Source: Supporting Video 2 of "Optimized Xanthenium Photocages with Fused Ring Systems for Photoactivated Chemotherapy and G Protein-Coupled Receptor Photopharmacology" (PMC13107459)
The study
The authors make photocages, light-removable groups that mask a bioactive molecule until irradiated, and test them with anticancer drugs and with WAY-161503 (WY), an agonist of the serotonin 5-HT2C receptor, a Gq-coupled receptor.

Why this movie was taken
It tests the caged agonist on live HEK293T cells transiently expressing 5-HT2C receptors, with 5 μM compound added. Cells are loaded with the calcium indicator Fluo-4 (brighter when calcium rises), shown in false colour from dark blue through purple to red. Single confocal view; labels read "before uncaging" and "after uncaging". Arrows mark irradiation points (green, 552 nm; red, 638 nm), irradiated sequentially for 0.5 s each. Playback is 25x; no clock is printed. The scale bar has no printed length (50 μm in the related figure).

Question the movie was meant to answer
Does calcium in the cells change after irradiation, and if so when and in which cells?

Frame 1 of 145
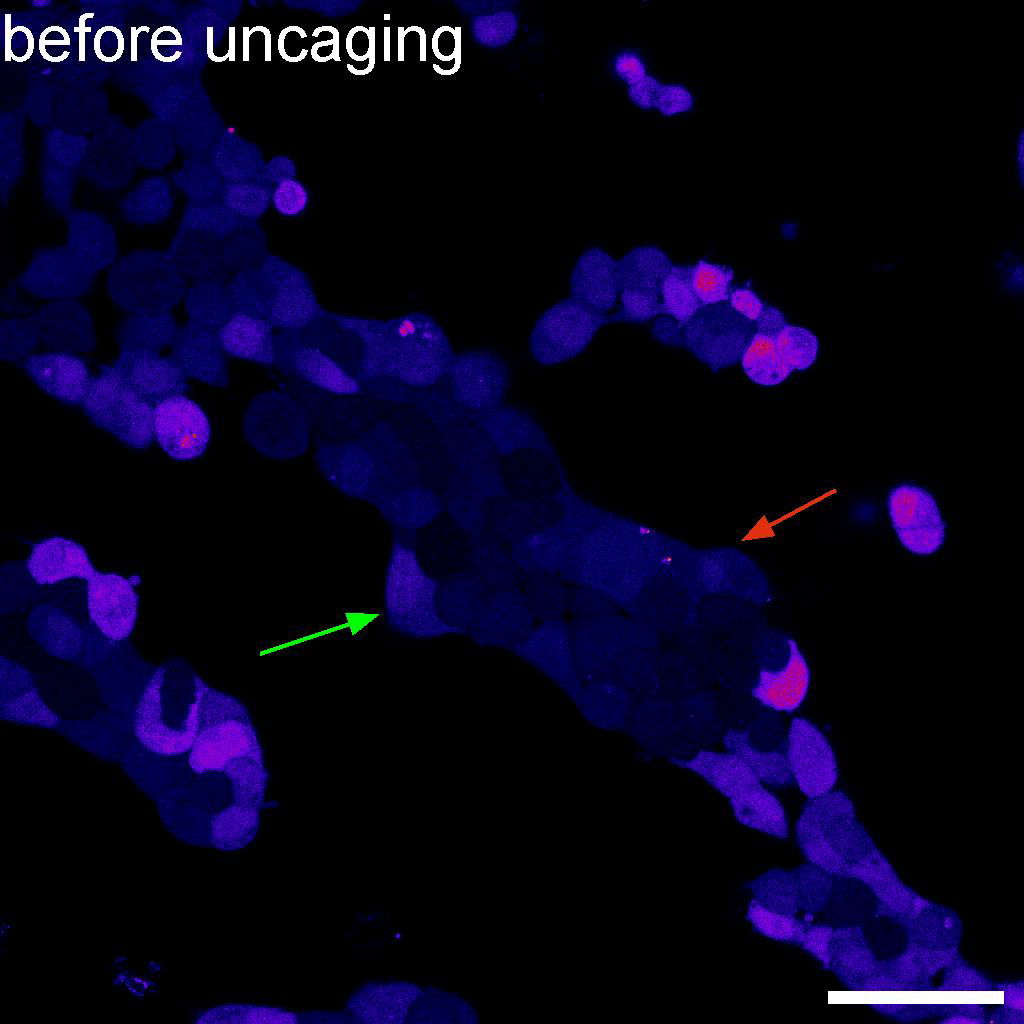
These HEK293T cells are at rest, awaiting an agonist that is present but chemically masked. The 5-HT2C receptor, expressed transiently and so probably at different levels from cell to cell, sits in the plasma membrane. When WAY-161503 activates it, Gq turns on phospholipase C, which makes IP3; IP3 opens channels in the endoplasmic reticulum, and stored calcium floods the cytosol, where Fluo-4 binds it and brightens. The photocage should keep the agonist from activating the receptor until light cleaves it. The experiment will test release at two points on opposite edges of the central cell cluster, one for 552 nm and one for 638 nm. Freed agonist could then diffuse to neighbouring cells.

Before uncaging, most cells in that cluster have low Fluo-4 signal, consistent with low resting calcium, including those beside the 638 nm point; the cell at the 552 nm point is somewhat brighter than its neighbours. Scattered cells, many rounded or at cluster margins, are already bright. Because Fluo-4 intensity also depends on dye loading and cell thickness, these may be heavily loaded or stressed cells rather than responding ones, and the small intense spots are probably dye trapped in organelles. One frame cannot exclude spontaneous calcium activity, so each cell's later change must be judged against its own baseline.

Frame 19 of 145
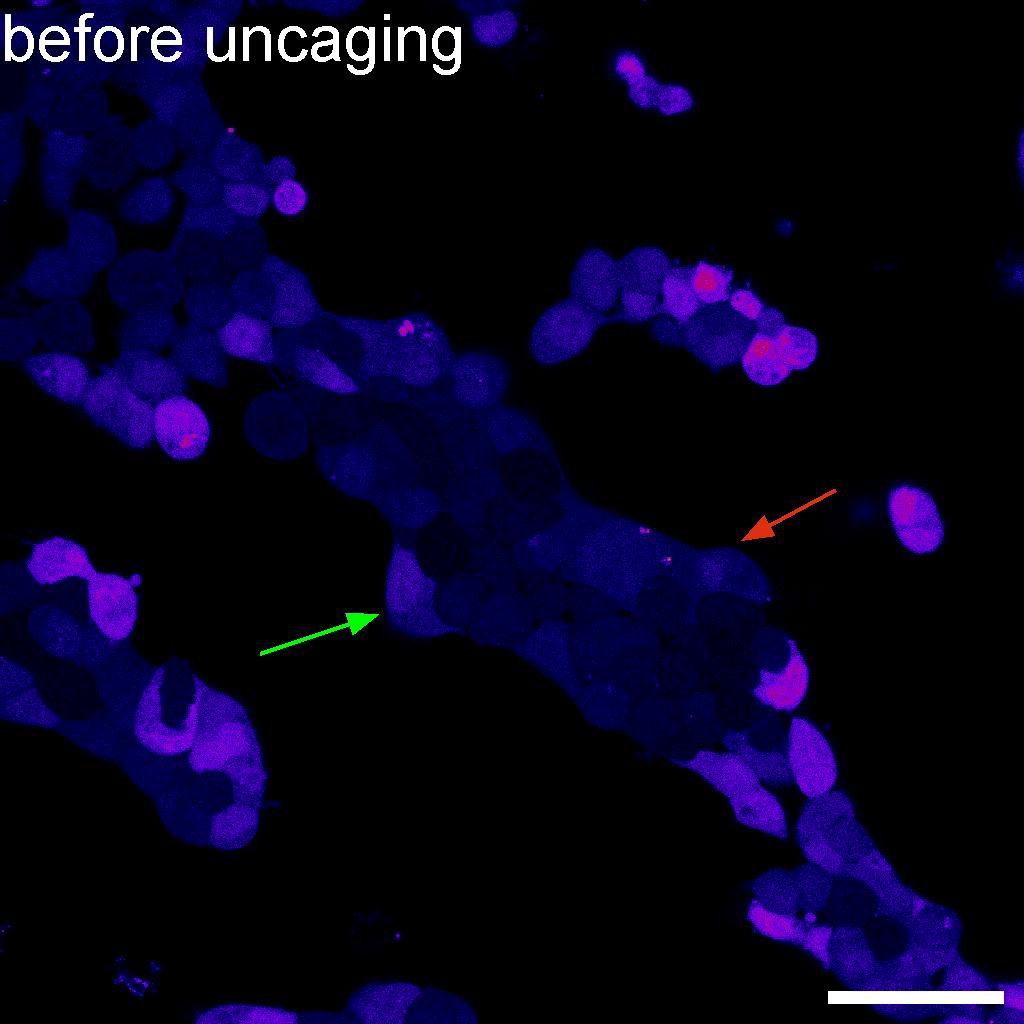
The cells stay largely at rest: none produces the abrupt, cell-wide Fluo-4 rise expected when IP3 empties the endoplasmic reticulum. The cell at the 552 nm point and the dim cells between the points hold their baselines, and the cell at the 638 nm point creeps up by only about a tenth. If the caged agonist is already in the bath, as the protocol implies, it is not causing an obvious release, and the light used to image Fluo-4 is not freeing enough of it to matter. The silence alone cannot prove that the cage is tight, because these frames do not show which cells carry the receptor.

The other changes are slow drifts. The bright crescent-shaped cell below the 638 nm point dims by about 15%, while a few bright cells farther along the strand and an angular cell farther up it brighten by roughly 15 to 20%. Slowly shifting calcium, dye loss or slight movement through the focal plane could each explain this. The opposite directions argue against one shared imaging drift, and the lack of spikes favours uneven dye loading or persistently raised calcium in the bright cells. Each cell still needs its own baseline for judging the light pulses, and the angular cell's is already rising.

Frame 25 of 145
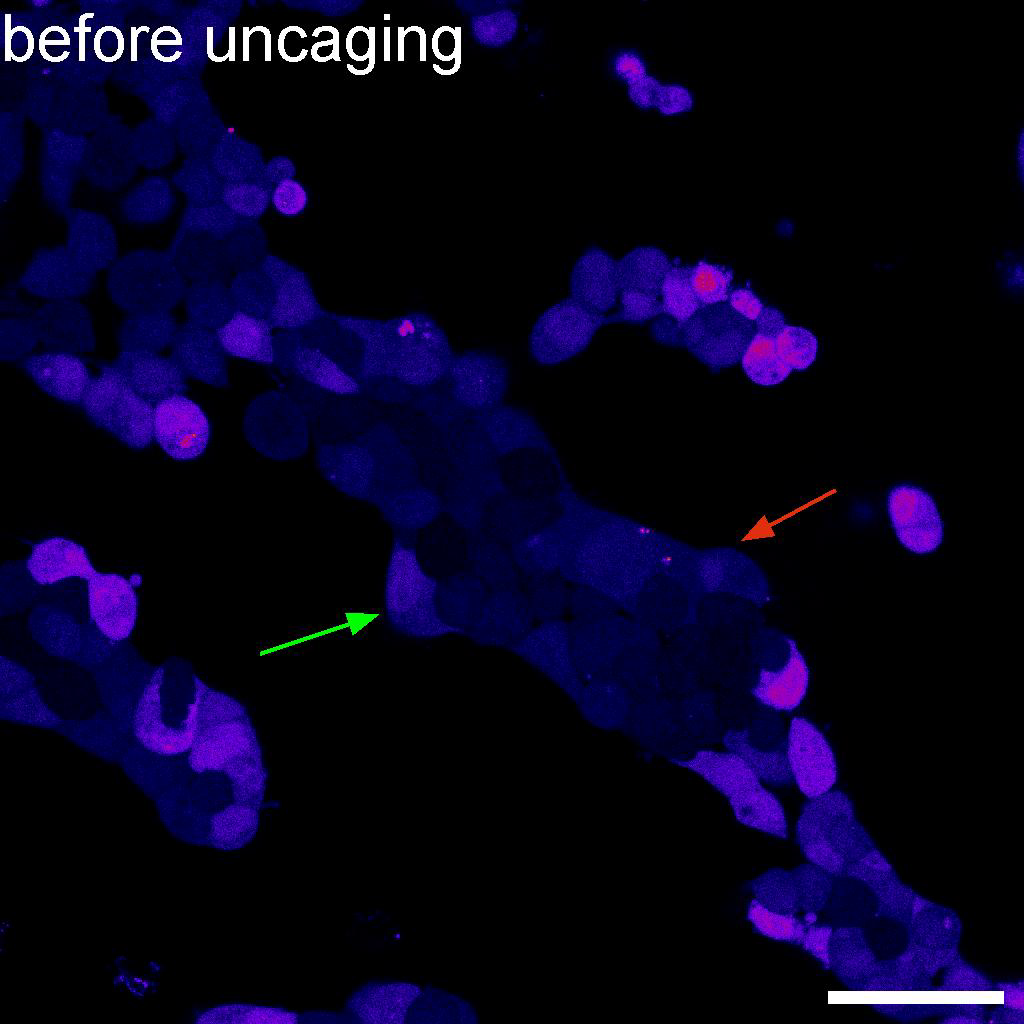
The target cells remain at rest: neither the brighter cell at the 552 nm point, the dim cells at the 638 nm point, nor the cells between them change their Fluo-4 signal beyond frame-to-frame flicker. Most bright rounded cells also hold steady, so the differences between cells still look like fixed differences in dye loading or resting calcium rather than ongoing spiking. The angular cell farther up the strand is an exception: it keeps edging upward, by a few percent, before any light pulse, which points to some spontaneous calcium change there.

This quiet at the targets is informative because 5-HT2C receptors are known from other work to signal partly without agonist, to a degree that depends on RNA editing (PMC3308946). If any of that is happening here, the IP3 it makes is probably too little to trigger visible release, or calcium pumps in the endoplasmic reticulum and plasma membrane clear calcium as fast as it leaks in. Both target areas therefore enter the light pulses from a flat baseline, against which a sudden cell-wide rise should be easy to recognise.

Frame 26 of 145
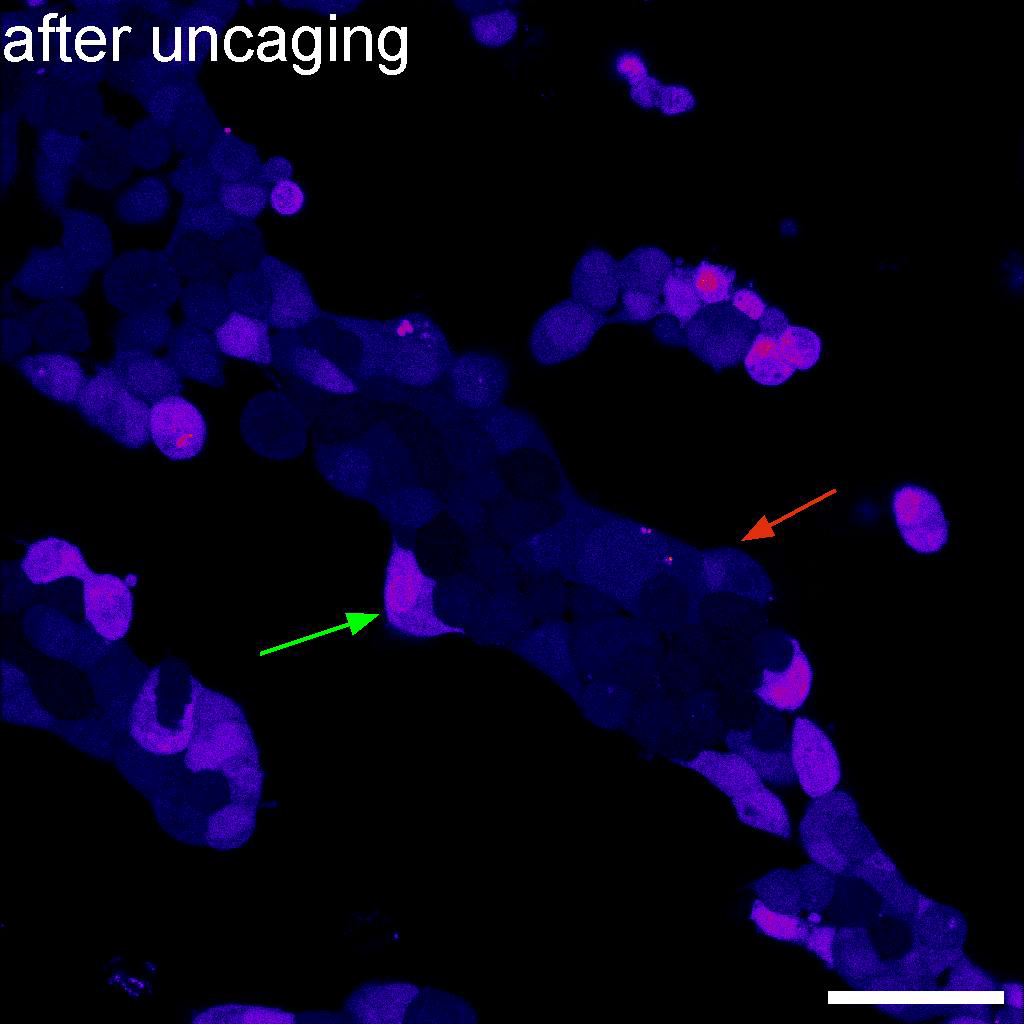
The cell at the 552 nm point has raised its cytosolic calcium, the first abrupt response in the movie. Its Fluo-4 signal is about 1.8 times its level in the last frame before uncaging, in the oval that is probably the nucleus and in the surrounding cytoplasm alike; the nucleus was already the brighter part at rest, and calcium reaches it through nuclear pores. The whole field is stretched sideways by about 1% relative to the previous frame, so recording was probably interrupted for the pulses and the true time between the two frames is unknown. A cell-wide rise like this fits freed WAY-161503 activating 5-HT2C receptors and IP3 emptying the endoplasmic reticulum, although this frame alone cannot exclude a direct effect of the intense light on the cell.

The dim cells touching it stay at or very near baseline, and the cell at the 638 nm point is barely above it. The adjacent cells may carry too few receptors, or too little agonist may have reached them yet. At the 638 nm point, the pulse may have released too little agonist, or may have met cells that respond later. Most distant bright cells hold steady, so the abrupt response is local; the angular cell up the strand only continues its earlier upward creep.

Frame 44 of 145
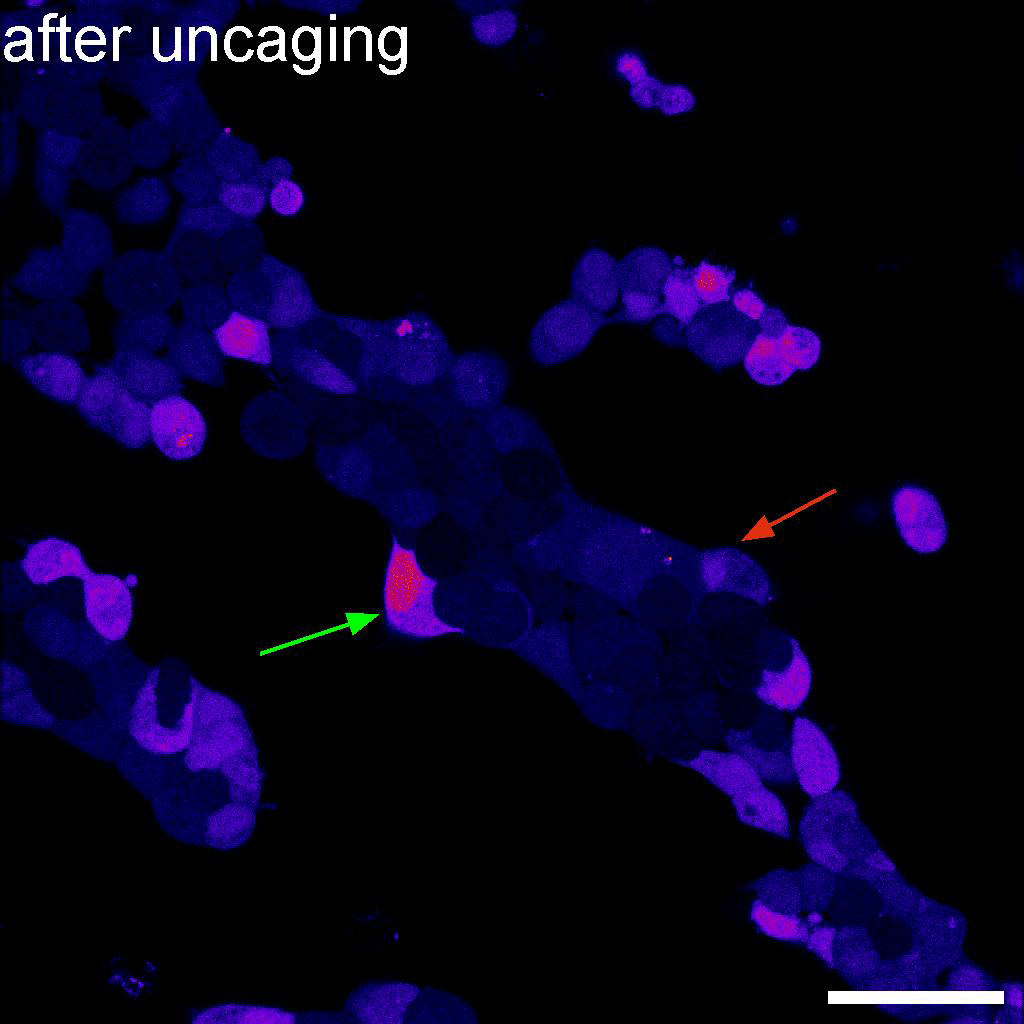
The cell at the 552 nm point climbs for about ten frames to roughly three times its resting Fluo-4 signal in the nuclear region, then eases only slightly instead of spiking and recovering. Emptying of the endoplasmic reticulum alone is usually cleared by calcium pumps, so the broad peak probably means continued receptor signalling with calcium entry through store-operated channels; injury from the light pulse, which would let calcium leak in, could look the same.

The cell at the 638 nm point now responds too, but more slowly and more weakly: its Fluo-4 signal starts to creep up within a few frames of uncaging and steepens after about frame 32, to about 1.6 times rest, with its probable nucleus brightest. Less agonist released or fewer receptors could explain this.

Near the first responder, a thin crescent of cytoplasm curving around a small round neighbour also brightens, roughly doubling by the end of the interval, while the round cell it hugs stays at baseline. If the scale bar is 50 μm it lies about 30 μm away, so agonist spreading from the first site, or a signal passed between cells, could have reached it. Most other cells between the points stay dim. The angular cell farther up the strand, already creeping up before uncaging, now rises much faster, perhaps from diffusing agonist or its own activity.

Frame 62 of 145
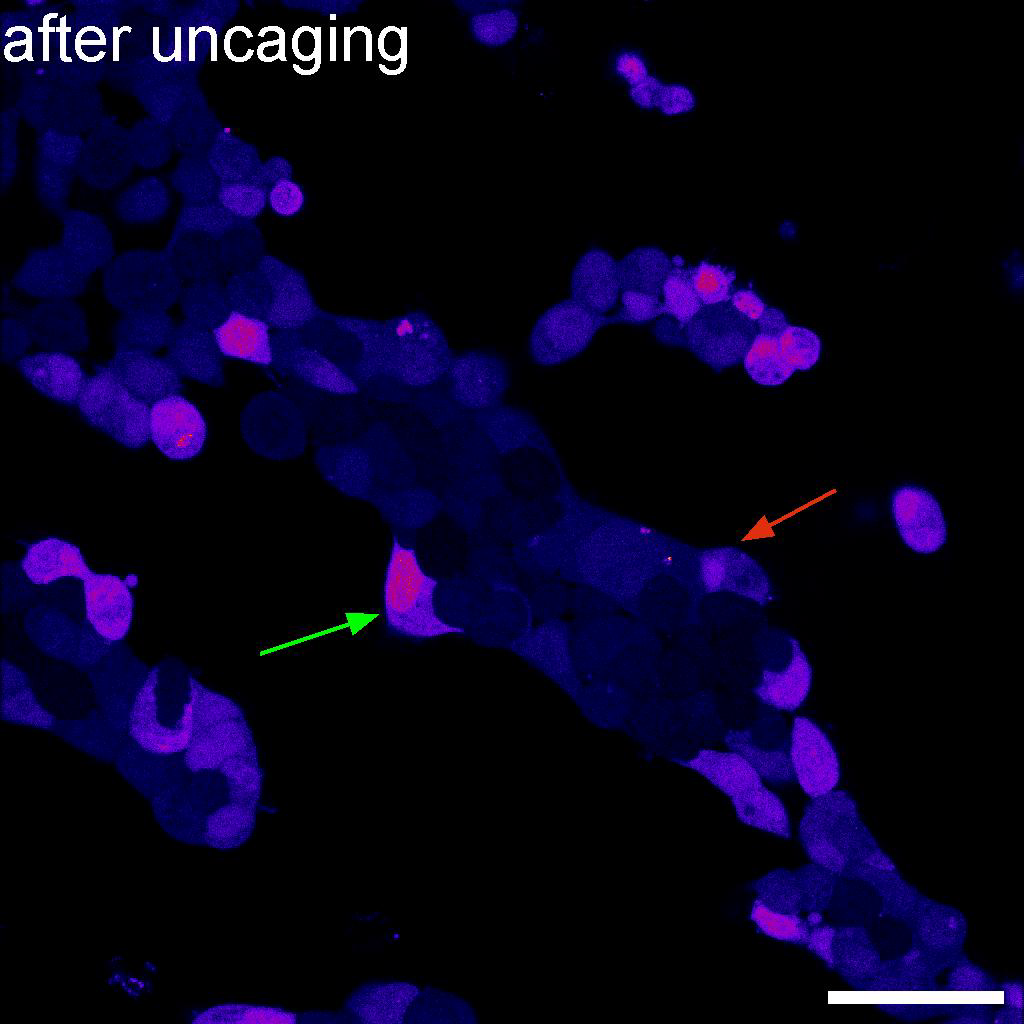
The first responder is recovering, while the cell at the 638 nm point reaches the top of a slower rise. The 552 cell keeps its calcium well above baseline, with about three-quarters of its rise left, but the Fluo-4 signal in its probable nucleus eases steadily. Bright cells elsewhere do not fade in step, so dye bleaching is an unlikely sole cause. Calcium pumps are probably outpacing release and entry as agonist diffuses away or receptors desensitise. This gentle fall, with the cell's shape intact, also weakens the idea of gross membrane damage from the light.

At the 638 nm point, the oval region brightens to nearly twice its resting level by about frame 60, still far weaker than the 552 cell. Between the points, the thin cytoplasmic crescent peaks near frame 50 and starts to fall, while a cell just beyond it on the same edge of the cluster has risen by more than a quarter. This nearer-then-farther order fits a weakening message spreading from the 552 nm site, such as diffusing agonist, but two cells cannot prove it. Most other dim cells stay at baseline; they may lack enough receptor or receive too little agonist. The angular cell farther up the strand tops out near frame 54 and begins to ease.

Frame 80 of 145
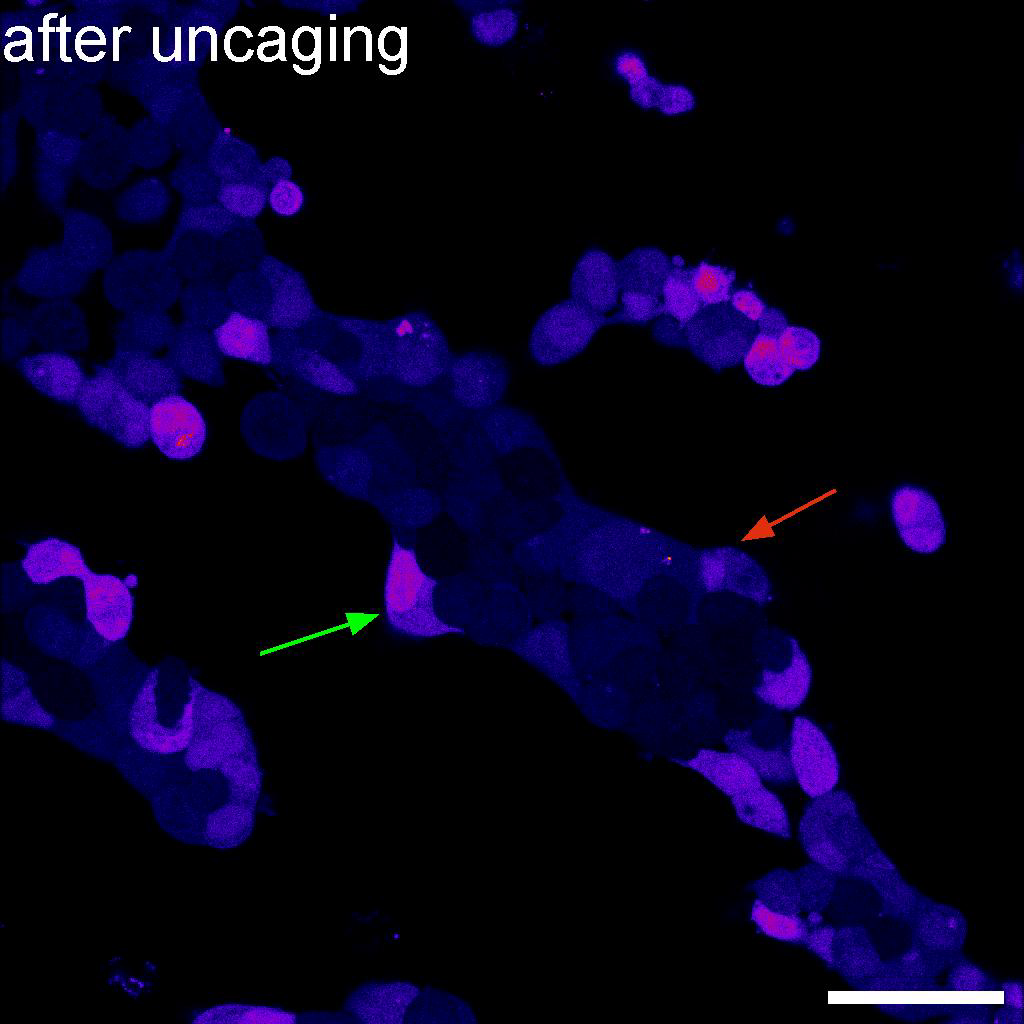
The cell at the 552 nm point keeps recovering: its calcium falls slowly and steadily, to about half of its rise, so that the Fluo-4 signal in its probable nucleus is clearly weaker than before but still above the resting level. Such a gradual decline suggests that pumps in the plasma membrane and endoplasmic reticulum are removing calcium only slightly faster than release or entry supplies it, probably as receptor signalling wanes. The cell keeps its shape, which again favours signalling over lasting light damage.

The cell at the 638 nm point also dips, losing about a fifth of its rise in nucleus and cytoplasm alike while the large cell beside it does not, so a calcium fall is likelier than a focal change. Between the points, the cytoplasmic crescent fades most of the way to rest, and the cell beyond it reaches its own small peak, about 40% above baseline, near frame 74.

The angular bright cell farther up the strand now declines, so its rise and fall look like a calcium transient; diffusing agonist could have caused it, but so could spontaneous activity, especially as many nearer cells stay dim. A rounded bright cell off the strand's upper end rises over the same period, which shows that the scattered changes are not uniform bleaching.

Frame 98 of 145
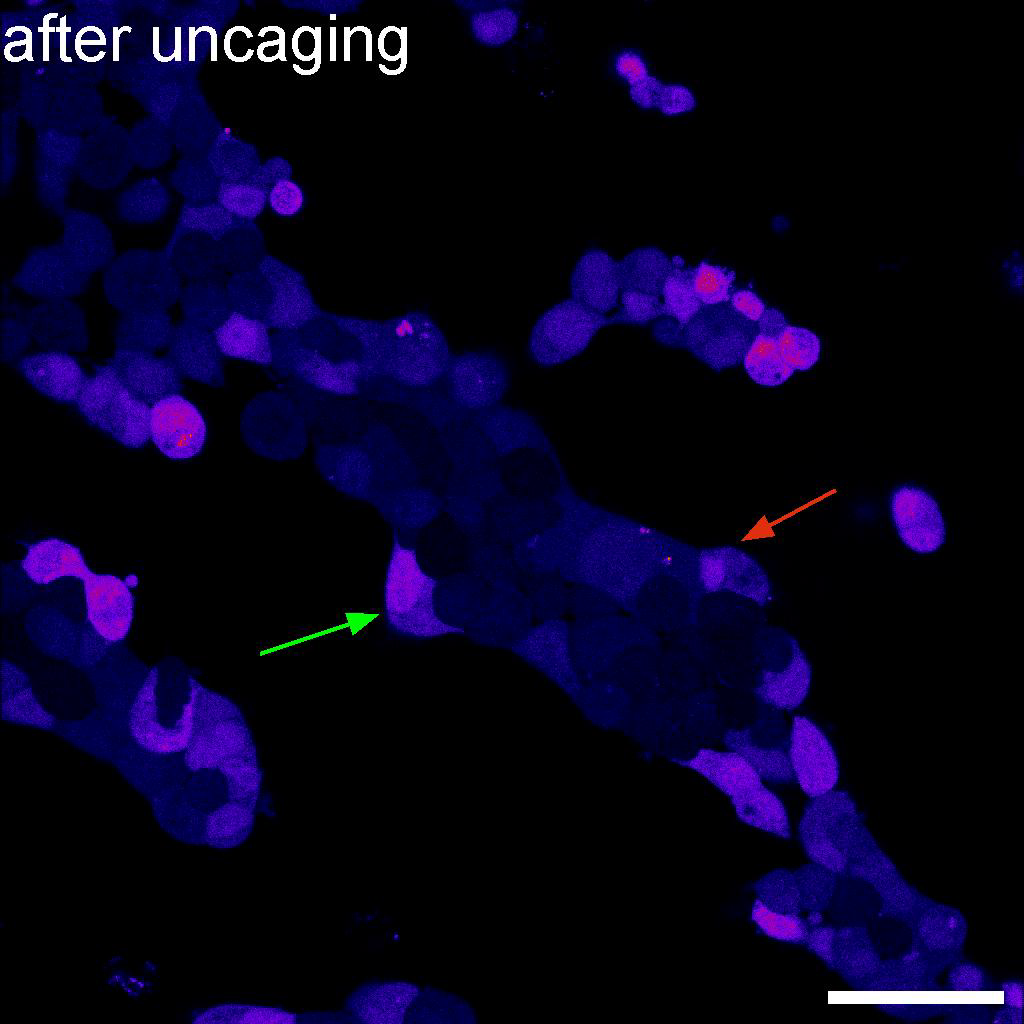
The cell at the 552 nm point is still bringing its calcium down, without a second spike: Fluo-4 fades gradually in its probable nucleus and in the surrounding cytoplasm, yet about a third of the rise remains. A single long decay fits a brief dose of agonist whose signal is waning while pumps slowly win over residual release or entry.

The cell at the 638 nm point behaves differently. After its dip it brightens again across the whole cell, almost to its first peak, about 40 frames after that peak. The large cell beside it does not share the dip and rebound, so focal drift is an unlikely cause. Slow calcium oscillation, which other cells often show at low agonist doses when IP3 release and store refilling alternate, is a plausible reading, although two humps are too few to establish a rhythm.

The cell beyond the cytoplasmic crescent holds most of its small rise. The angular cell up the strand keeps falling, while a cell above it brightens to a small peak. The crescent-shaped bright cell below the 638 nm point also dims, but it was already dimming before uncaging, so its fall cannot be tied to the agonist. Most other dim cells between the points remain unrecruited.

